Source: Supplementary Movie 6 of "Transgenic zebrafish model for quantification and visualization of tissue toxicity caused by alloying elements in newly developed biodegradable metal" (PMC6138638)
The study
The authors place zebrafish embryos, from 6 hours post fertilisation (hpf), in solutions of metal ions used as alloying elements in biodegradable implants (Mg, Zn, Ca, Y, Al). They use transgenic lines with fluorescent organs to examine the heart, vessels, liver and nervous system, and test cultured cells in parallel.

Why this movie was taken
It is the treated member of a control/treated pair (Movie 5 is the AlCl3 control group) for observing the heartbeat. The fish is Tg(cmlc2:EGFP), in which the cardiac myosin light chain 2 promoter drives EGFP in cardiac tissue, so the green signal is the heart. It was treated with 25 µM AlCl3; test solutions were refreshed every 2 days. The caption gives the age as 148 hpf (the methods list 144 and 168 hpf, so the exact age is unsure). Single fluorescence panel, 86 frames, 320 by 240 pixels, no printed clock or scale bar; frame interval, scale and view orientation are not stated.

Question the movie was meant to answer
What do the form and beating of the heart look like in a fish kept in 25 µM AlCl3 at this age?

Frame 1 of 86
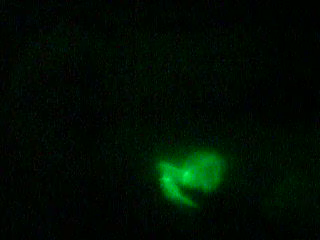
The heart of a zebrafish larva about six days old is caught here with one chamber rounded and the other narrow. EGFP driven by the cmlc2 promoter marks the cardiomyocytes of both chambers, but not blood or the pericardial sac. Normally, pacemaker cells at the venous inflow start each beat; the atrium contracts, excitation slows at the atrioventricular canal, and the ventricle then ejects blood into the outflow tract. By this age, looping has usually folded the chambers compactly side by side.

In this fish, a broad, dim chamber joins a sharply bent, tapering limb through a waist that is probably the atrioventricular canal; the bright spot there may be folded or overlapping myocardium. The broad chamber is probably the thin-walled atrium, filled, and the limb a contracted or poorly filled ventricle, but without a known orientation the identities could be reversed. The spread-out, angular arrangement would fit the incomplete looping or stretching seen in other cardiotoxic exposures, often with pericardial oedema, though view angle could contribute and oedema is not visible with this marker.

The movie tests whether a heart kept in 25 µM AlCl3 still fills, contracts and coordinates its chambers. One frame cannot show rhythm, and attributing the form to aluminium needs the control.

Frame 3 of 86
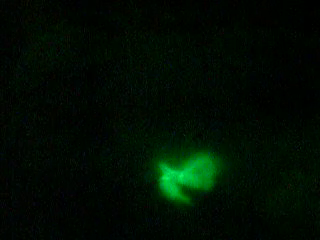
The heart is beating, and its two chambers move in quick succession rather than in simple opposition. The bent limb shrinks first: by frame 2 its tapering tip draws back and its outline loses about a quarter of its area, while the broad chamber stays full. One frame later the broad chamber's far wall pulls in toward the waist, its area falls by about a fifth, and its cmlc2:EGFP signal becomes slightly denser, as expected when shortening cardiomyocytes pack the same reporter into less space. In that same frame the limb widens again.

In cardiomyocytes generally, calcium release drives the actin-myosin shortening behind such a stroke. Two readings fit. The limb may be an atrium that contracts just ahead of a broad ventricle and then refills from the veins. Or the broad chamber may be an atrium whose stroke fills a limb-shaped ventricle that had just emptied. Either way, excitation and contraction still work in this treated heart; rate and regularity need more cycles.

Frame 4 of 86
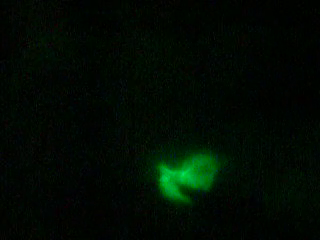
The heart is at the smallest point of this stroke of the broad chamber, which has lost a little under a quarter of its full outline. The far wall has moved in slightly further since the previous frame, so the muscle is still shortened and relaxation has not visibly begun. The overall dimming between these frames affects the whole image, background included, so it is a change in recording and does not report stretching of the cmlc2:EGFP-bearing wall.

The limb keeps the width it gained during the stroke, and its tip is no longer retreating. A filled limb would hold this shape if a closed or narrow canal, or simply the lack of a contraction of its own, keeps blood in it. Calcium clearance should now let the broad chamber expand again. Chamber identity and rhythm remain unresolved.

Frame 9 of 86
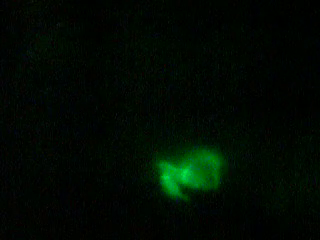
The broad chamber relaxes and fills through this interval, while the bent limb holds its volume at first and then shrinks abruptly. The broad chamber's far wall moves outward in small steps, and its middle dims while a brighter rim and the spot at the waist remain. That is how a stretched myocardial shell around a blood-filled lumen should look, with its edges seen through more cmlc2:EGFP-bearing muscle than its face. By frame 9 its outline is about 30 per cent larger than at the peak of the stroke.

The limb stays wide until about frame 7, then narrows, and by frame 9 its tip has drawn back and it has lost about a third of its area. The same retraction came just before the first stroke, so another stroke may be close. The gradual filling after a quick contraction is expected of working heart muscle, as calcium is cleared and returning blood stretches the wall. The limb may be an atrium topping up a broad ventricle, or a ventricle ejecting while a broad atrium fills from the veins. Both fit, and both show the chambers still moving in relation to each other.

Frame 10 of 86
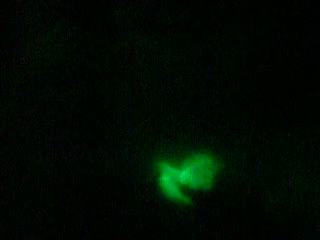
The heart has started its next beat: the broad chamber switches from fully filled to contracted within a single frame. Its far wall pulls in toward the waist, its outline loses about a quarter of its area, and the dim centre seen at full stretch fills in with cmlc2:EGFP signal as the shortening myocardium packs closer around a shrinking lumen. A fresh wave of excitation has probably just triggered calcium release across this chamber.

The bent limb, small one frame earlier, widens again and its tip reaches out, repeating the sequence of the first beat: limb retraction, then a broad-chamber stroke with limb re-expansion. The limb could be receiving blood from its neighbour, or be relaxing after its own contraction and refilling from the veins.

The previous stroke began at frame 3, so one cycle takes about seven frames. A second similar stroke shows that the ordered beat repeats, but regularity needs more cycles, and chamber identity is still open.

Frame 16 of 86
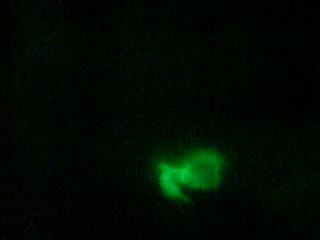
The broad chamber has finished its stroke and spends this interval relaxing and refilling, repeating the quick-contraction, slow-filling pattern of the previous beat. Its far wall stays drawn in only briefly, then moves outward in small steps, while the middle dims and a brighter cmlc2:EGFP rim returns around it. The myocardium is probably lengthening as calcium is cleared and incoming blood stretches the wall.

The limb stays wide until about frame 15, then slims, fades in its lower part and draws back its tip at frame 16, just as the broad chamber reaches full size. This is the third such retraction, after those at frames 2 and 9, and both of those came one frame before a stroke. Transfer of blood from limb to broad chamber would explain the pairing, though tilting of the limb could contribute.

No new stroke is visible; a cycle of about seven frames predicts one next. At its smallest this chamber still kept about three quarters of its projected outline. That could mean modest shortening, but sparse sampling may miss the peak, and only the control could show whether it is unusual.

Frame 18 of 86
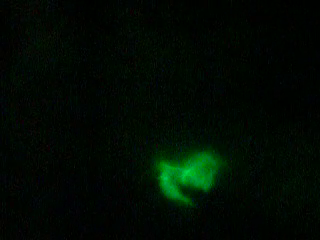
The heart makes a third stroke of the broad chamber, when a seven-frame rhythm predicted it. The far wall pulls in toward the waist over two frames, the rounded outline becomes angular, and the cmlc2:EGFP signal fills much of the dim centre, as expected when shortening cardiomyocytes close around a shrinking lumen. This stroke looks smaller than the second: the outline loses about 14 per cent of its area rather than a quarter. The free lower corner stays prominent while the side wall moves in, so the chamber may be shortening unevenly or twisting, though a change of tilt could look the same and would also alter the apparent stroke.

The limb's tip reaches out again, as in the earlier strokes, but this time its middle does not widen, and its upper part dims between the bright outer wall and the waist. A limb that lengthens without widening may be filling less, or may be seen from a slightly different angle.

Three strokes about seven frames apart support a regular beat in this treated fish, but their unequal appearance is new, and without the frame interval they give no heart rate.

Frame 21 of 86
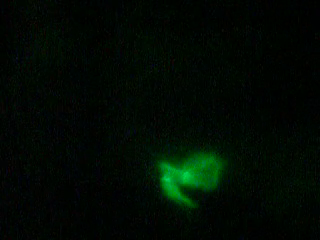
The broad chamber has passed the peak of its third stroke and is refilling. Its far wall moves outward one frame after the peak, and its face dims as the myocardium stretches and thins. The lower corner that stood out during contraction does not retreat; the side wall fills out beside it until it blends into a fuller outline. If the corner came only from twisting during the stroke, it should withdraw as the muscle relaxes, so a tilt of the heart is at least as likely.

The limb narrows along its middle while its tip reaches farther than before. That could be a stretched, poorly filled limb, or a limb swung more nearly into the plane of view; it is not the short, retracted shape that came before each stroke.

The spot at the waist becomes more compact and stands out more. If this is the atrioventricular canal, its slowly conducting muscle may be tightening, which would help limit backflow. Dimming of the neighbouring wall could also make it more conspicuous, and valve leaflets, being endocardial, are not marked by cmlc2:EGFP. A steady rhythm predicts the next stroke around frames 24 to 25.

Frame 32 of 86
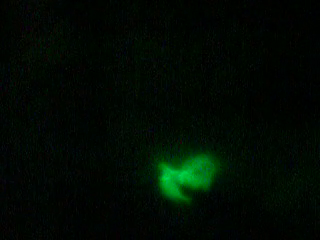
The heart completes a fourth stroke of the broad chamber, refills, and is now in a fifth. The fourth begins at frames 24 to 25, as predicted, and the fifth about seven frames later. Pacing is steady, but the strokes are not alike. In the fourth, the lower corner protrudes and the outline loses only about 12 per cent of its area; in the fifth it loses about a quarter and the corner no longer stands out. A twist built into every beat is therefore not supported.

The limb draws back its tip at frame 23 and again by frame 31, just before each stroke, and reaches out as the stroke runs. It widens clearly only with the larger fifth stroke; with the fourth it mainly lengthens. Either more blood passes between the chambers in some beats than in others, or a slow rocking of the heart changes how much of each stroke is seen.

The waist spot is most compact while the broad chamber refills after the fourth stroke and more diffuse around each stroke. Limb retraction accompanies every stroke so far, but because limb filling varies, full one-to-one transmission between the chambers cannot be assumed. Regular contraction of the broad chamber persists in this treated fish.

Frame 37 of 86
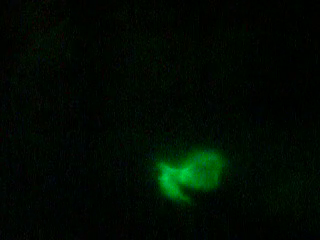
The heart has spent this interval in the slow half of its fifth cycle, with the broad chamber relaxing and refilling. Its far wall moves outward in small steps, its face dims as the cmlc2:EGFP-bearing myocardium stretches, and the side wall rounds out. Between frames 36 and 37 the expansion quickens, and the chamber grows by about a tenth in one frame.

The limb stays wide and keeps its size until frame 36, then begins to lose area in that same frame. A late surge in the broad chamber as the limb starts to shrink is what an atrial stroke topping up a ventricle would produce. In larval zebrafish, ventricular filling depends mainly on the atrial stroke (PMC8771564), however, and here most of the filling comes earlier and gradually, which suits an atrium receiving venous blood. In that case the limb would be a ventricle just beginning to eject.

The waist spot remains visible but is less sharply set off than in the previous refilling. No new stroke has begun; a steady rhythm predicts one around frames 38 to 39.

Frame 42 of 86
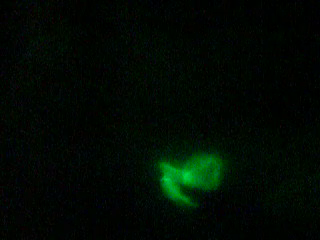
The heart makes its sixth stroke of the broad chamber on schedule, at frame 39, with the far wall drawn in and the lower corner prominent, then refills as its face dims and the rim returns. The limb reached its smallest size one frame before the stroke, at frame 38, and reached out again as the stroke ran.

This is another of the smaller-looking strokes, with about 12 per cent of the outline lost. The limb does not widen with it; by frame 42 it is long and narrow, and the broad chamber's lower corner stays low while the side wall refills. The same combination followed the third stroke, so the heart appears to alternate between two postures over more than one beat. Rocking of the heart, perhaps by nearby jaw or gill movements, could do this; so could beats in which little blood passes between the chambers.

The waist spot sharpens just after the stroke and is most compact at frame 42. Canal muscle may be tightening, but the long, thin posture of the limb could also expose overlapping muscle there. Regular strokes of the broad chamber persist in this treated fish.

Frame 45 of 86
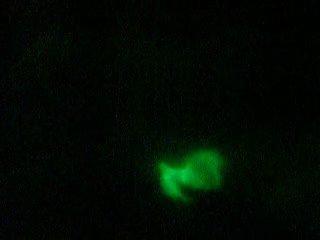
The heart is late in its sixth cycle, and the two chambers change in opposite directions. The limb shrinks quickly: from its long, extended shape it draws back its tip and loses about a quarter of its area over three frames, without thickening. Over the same frames the broad chamber grows fuller and taller, by about 13 per cent, and its far wall shows no inward pull, so the seventh stroke has not visibly begun. A steady rhythm predicts it next.

The compact waist spot spreads and merges toward the limb, and the limb's upper part brightens. Limb retraction has now preceded every stroke since the start, so it belongs to the beat. If the limb is the atrium, this is its contraction pushing blood through a loosening canal into the ventricle. If it is the ventricle, it is ejecting into the outflow while a broad atrium finishes filling from the veins.

The order alone does not settle it. A limb-to-broad lead of about one frame suits atrium before ventricle, whereas the opposite identity would need a long interval between the broad chamber's stroke and the limb's. Tilt may add to the limb's apparent shortening.

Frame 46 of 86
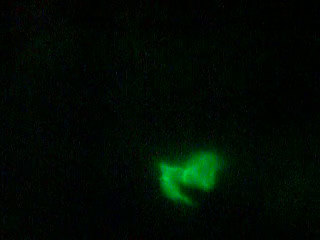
The heart fires its seventh stroke of the broad chamber on schedule, seven frames after the sixth. Its far wall pulls in, its lower corner stands out and its face brightens as the cmlc2:EGFP-bearing muscle shortens, so the steady rhythm continues in this treated fish. The outline loses only about 9 per cent of its area, so this is another of the smaller-looking strokes.

Within the same frame, the limb lengthens by about a sixth and its tip reaches out again, but it widens only slightly. Its upper part dims between a brighter outer wall and the waist, as a stretched wall around blood would, or as the limb would if it swung to a different angle. An atrial stroke filling a ventricle, or an atrium relaxing just after its own contraction, would both lengthen it; the weak widening suggests that little blood has entered yet.

The waist now shows a narrow bright band at the chamber boundary in place of the broader glow seen just before. The band may be canal muscle or a fold seen edge-on.

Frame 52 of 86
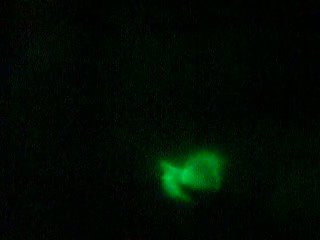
The heart relaxes out of its seventh stroke and reaches the end of filling, with the quickest change now in the limb. The broad chamber refills gradually as its far wall moves out, while its lower corner stays low until frame 50 and then softens. The limb keeps its size and lengthens through frame 50, the waist spot is compact, and the upper limb stays dim. Then, between frames 51 and 52, the limb's tip pulls back and its outline loses about a fifth of its area, the waist signal spreads, and the broad chamber's centre dims inside a clearer rim.

The limb shortens without thickening, so it loses projected size rather than simply folding into a stouter shape. The broad chamber is close to its largest but gains little in this last frame. A retraction of this kind has preceded every stroke so far. Its abruptness fits active shortening of the limb, which as an atrium would give the ventricle a final top-up; a ventricle ejecting late in the cycle would also shrink. Swinging or tilting of the limb could exaggerate it. A steady rhythm predicts the eighth stroke next.

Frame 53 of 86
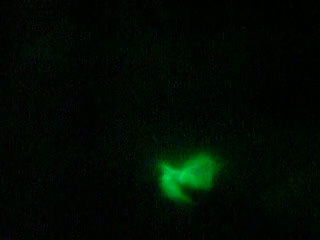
The heart fires its eighth stroke of the broad chamber on schedule, seven frames after the seventh. Its far wall pulls in, the rounded outline turns angular, and its face brightens as the cmlc2:EGFP-bearing muscle shortens around a smaller lumen. The outline loses nearly a quarter of its area, far more than in the sixth and seventh strokes.

The limb, short and narrow one frame earlier, now widens by about 14 per cent and bows outward. Wide limb and large stroke also went together in the first, second and fifth beats, whereas in the others the limb lengthened without widening. Either more blood moves between the chambers in these beats, or the heart has rocked back to a posture that shows the motion better.

If the limb's shortening was active, it led this stroke by only about a seventh of a cycle. That suits atrium-to-ventricle delay with the limb as atrium; the opposite identity would need most of a cycle from the broad chamber's stroke to the limb's smallest size. The widening limb would then be refilling from the veins rather than receiving blood from its neighbour. Identity remains unproven, but regular strokes persist in this treated fish.

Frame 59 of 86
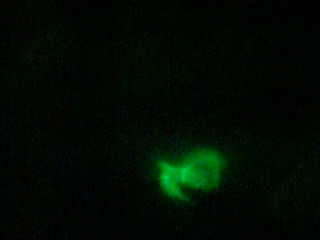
The heart relaxes from its eighth stroke and ends the interval with a probable transfer of blood from the limb into the broad chamber. At first the broad chamber expands slowly: its far wall creeps outward and its face dims as the cmlc2:EGFP-bearing myocardium stretches, while the limb keeps the width it gained in the stroke.

The limb then slims by about a tenth and its tip draws back and fades at frame 59, just as the broad chamber rounds out to its fullest and a clear rim surrounds its dim centre. The limb loses about a fifth of its area in that frame while the broad chamber gains about 7 per cent. The compact waist spot also opens into a curved band along the chamber boundary, as a loosening canal might. Atrial contraction topping up a ventricle would explain this well, and it comes just before the expected ninth stroke.

This favours the limb as atrium, because the receiving chamber visibly enlarges as the limb shrinks, as it also did late in the sixth cycle. Most of the broad chamber's growth came earlier, however, while the limb hardly changed, so venous filling of a broad atrium is not excluded, and tilt may shape the limb's outline. Identity remains unproven.

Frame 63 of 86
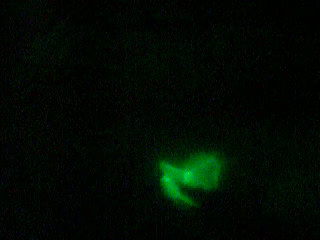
The heart fires its ninth stroke of the broad chamber on schedule, about seven frames after the eighth, then relaxes. The far wall pulls in at frame 60, the chamber is smallest at frame 61 with its lower corner prominent, and its side wall recovers over frames 62 and 63, with little sign yet of the clear rim of full filling. The cmlc2:EGFP-bearing muscle is probably lengthening as calcium is cleared and blood returns. The outline lost only about 13 per cent of its area, so this again looks like a smaller stroke.

The limb reaches out as the stroke begins but does not widen. By frame 63 it is long and narrow, its tip extended, and the waist spot is compact, just as after the third, sixth and seventh strokes. A limb that lengthens without gaining width gives no clear sign of filling or of ejecting.

The heart's posture thus changes over a period longer than one beat. Rocking of the heart by something nearby, or beats that move less blood between the chambers, could both do this, and the marker cannot separate them. Regular strokes persist in this treated fish, and identity remains open.

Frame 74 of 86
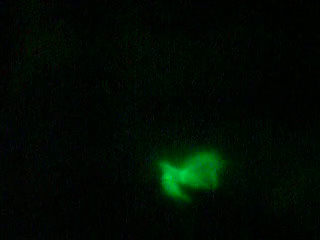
The heart completes its tenth stroke of the broad chamber on schedule and is just starting the eleventh. At frames 67 to 68 the far wall is drawn in, the lower corner protrudes and a narrow band marks the waist, but the outline loses only about 7 per cent of its area, the smallest-looking stroke so far. The chamber then refills through frame 73 as its wall moves out and its face dims. The lower corner stays low until frame 72, well into filling, so it follows the slower change of posture rather than the stroke itself.

The limb shortens at frame 66, just before the tenth stroke, reaches out with it, and becomes long and narrow by frame 72 with a compact waist spot. It then draws back, and by frame 74 it is short, its upper part is brighter, and the waist signal spreads toward it, while the broad chamber's side wall already dents inward. This overlap is what a brief lead would produce if the limb, as atrium, contracts and excitation then crosses the canal to the ventricle. A tug from the broad chamber's own contraction could also shorten the limb, so identity remains unproven.

Seven-frame spacing still holds for the broad chamber, with no pause. Because limb filling varies between beats, steady spacing does not by itself prove that every beat is transmitted equally.

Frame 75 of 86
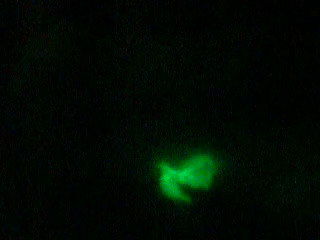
The heart is now clearly in the eleventh stroke of the broad chamber, confirming that the inward dent at frame 74 was its onset. The far wall and lower corner draw in together toward the waist, the rounded top flattens, and the chamber's dim face loses its contrast as shortening cardiomyocytes close around a smaller lumen. The outline has lost about a quarter of its area, so this is one of the large strokes.

The limb, short one frame earlier, widens by about an eighth, bows outward and its tip reaches slightly farther. If the broad chamber's contraction had shortened the limb by tugging on it, this stronger contraction should have shortened it further, so that explanation loses weight. An atrial limb relaxing after a brief leading stroke and refilling from the veins fits; so does a ventricular limb receiving a large volume from a contracting atrium. As in the first, second, fifth and eighth beats, a large stroke and a wide limb go together. Identity stays unproven, but regular beating continues in this treated fish.

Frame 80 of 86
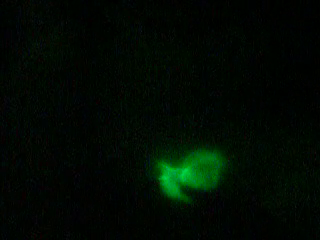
The heart spends this interval relaxing out of its eleventh stroke, with the broad chamber refilling steadily. Its indented side wall rounds out, the far wall creeps outward, and the face dims inside a faint rim, as expected when calcium is cleared and the cmlc2:EGFP-bearing myocardium stretches around returning blood.

The limb stays wide through frame 79, then slims at frame 80 and loses about 15 per cent of its area, as the broad chamber makes its largest late step outward. About two thirds of the broad chamber's regrowth therefore comes before any limb shrinkage, and the rest comes with it. If the limb is the atrium, blood must be entering the ventricle early and passively, although at 5 days the zebrafish ventricle fills mainly with the atrial stroke (PMC8771564). Venous filling of a broad atrium fits the early phase more simply; the coupled late step fits limb-as-atrium better.

No twelfth stroke is visible yet; the rhythm predicts one around frames 81 to 82, and the limb should be at its smallest just before it.

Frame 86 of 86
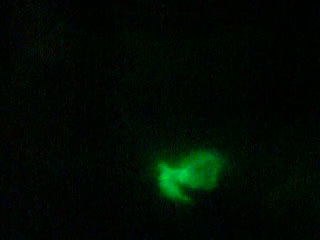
The heart fires its twelfth stroke of the broad chamber on schedule and ends the movie refilling. The side wall starts inward at frame 81, and by frame 82 the chamber is small and angular, with about a quarter of its outline lost as the cmlc2:EGFP-bearing muscle shortens. Expansion is slower: the face dims and the outline grows through frame 86, but remains below full size, so refilling is incomplete.

The predicted limb shortening appears: by frame 81 its tip has drawn back and it has lost over a fifth of its area since frame 79, then it widens and reaches out at frame 82. Limb retraction has thus come just before, or as, each of the twelve strokes began. That supports a leading atrial limb, but a limb-shaped ventricle emptying late and refilled by an atrial stroke would follow the same order, so identity remains unproven.

The broad chamber kept a steady beat of about 7.2 frames with no visible pause. The beats did not look alike: strokes 1, 2, 5, 8, 11 and 12 were large and widened the limb, while the others were small and only lengthened it. A second rhythm of about 10 frames accompanies this, perhaps rocking of the heart by jaw or gill movement, perhaps unequal coupling between chambers. Aluminium has not abolished pacemaking or contraction here; conduction across the canal is less certain.

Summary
The larval zebrafish heart is two muscular chambers in series: pacemaker cells excite the atrium, conduction slows at the atrioventricular canal, and the ventricle then ejects. Here cmlc2:EGFP shows a broad chamber joined by a waist, probably that canal, to a bent, tapering limb. The broad chamber makes twelve strokes, beginning at about frames 3, 10, 17, 24, 31, 39, 46, 53, 60, 67, 74 and 81. Each takes one or two frames: its wall draws in as cardiomyocytes shorten. Slower refilling follows, with the face dimming as the wall stretches (frames 4–9, 32–37, 75–80). The limb draws back to its smallest size just before, or as, each stroke begins (frames 2, 9, 16, 23, 31, 38, 45, 52, 59, 66, 74, 81), then reaches out again. The beats do not look alike: strokes 1, 2, 5, 8, 11 and 12 take 23–25 per cent off the broad outline and widen the limb, whereas the others take 7–14 per cent and mainly lengthen it. Which chamber is the atrium remains unresolved. The movie ends with the broad chamber still refilling.

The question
The movie answers this partly. In 25 µM AlCl3, this fish's broad chamber beats steadily, once every 7.2 frames, with no pause. Pacemaking and contraction are therefore not abolished; because limb filling varies, equal transmission of every beat across the canal is not shown. The form differs from the paired untreated fish of the same stated age, whose heart is compact, with a bright rounded chamber lying directly against a dimmer one and two bright points at their border. The treated heart is spread out, with a narrow limb and a waist between chambers, although view angle could contribute. The untreated heart beats every 6.0 frames; if both were recorded at the same frame interval, the treated heart is about 16 per cent slower. The 72 hpf pair shows almost no difference (about 7.6 frames treated, 7.5 untreated). This is one fish per group. True heart rate needs the frame interval, and output, blood flow and oedema are not measured.

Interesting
First, this heart carries a second rhythm of about 10 frames besides its beat. It changes the limb's width and upper brightness, the prominence of the broad chamber's lower corner (frames 17–21, 39–41, 46–50, 67–72) and the apparent size of each stroke. The beat alone accounts for about a third of the changing signal here, against about nine tenths in the untreated fish and in both 72 hpf fish. The rhythm is fairly secure, its cause unknown: rocking by jaw or gill movement, or incomplete coupling of the chambers. Bright-field imaging of the jaw together with a calcium sensor in both chambers would decide.

Second, chamber identity gets conflicting clues. The limb's brief retraction about one frame before each stroke suits a leading atrium, and late in some cycles the broad chamber enlarges as the limb shrinks (frames 45, 59). However, the limb is the brighter chamber, as the thicker-walled ventricle usually is (PMC8771564), and a ventricle refilled by the atrial stroke would re-expand just as the limb does. An atrial reporter would settle it.

Third, the waist signal is compact during refilling after several strokes (frames 21, 42, 63) and spread or band-like around others (frames 46, 59). Canal muscle may tighten and loosen, but the compact state is strongest when the limb is long and thin, so posture may expose overlapping muscle. Light-sheet imaging with an endocardial valve marker would separate these.

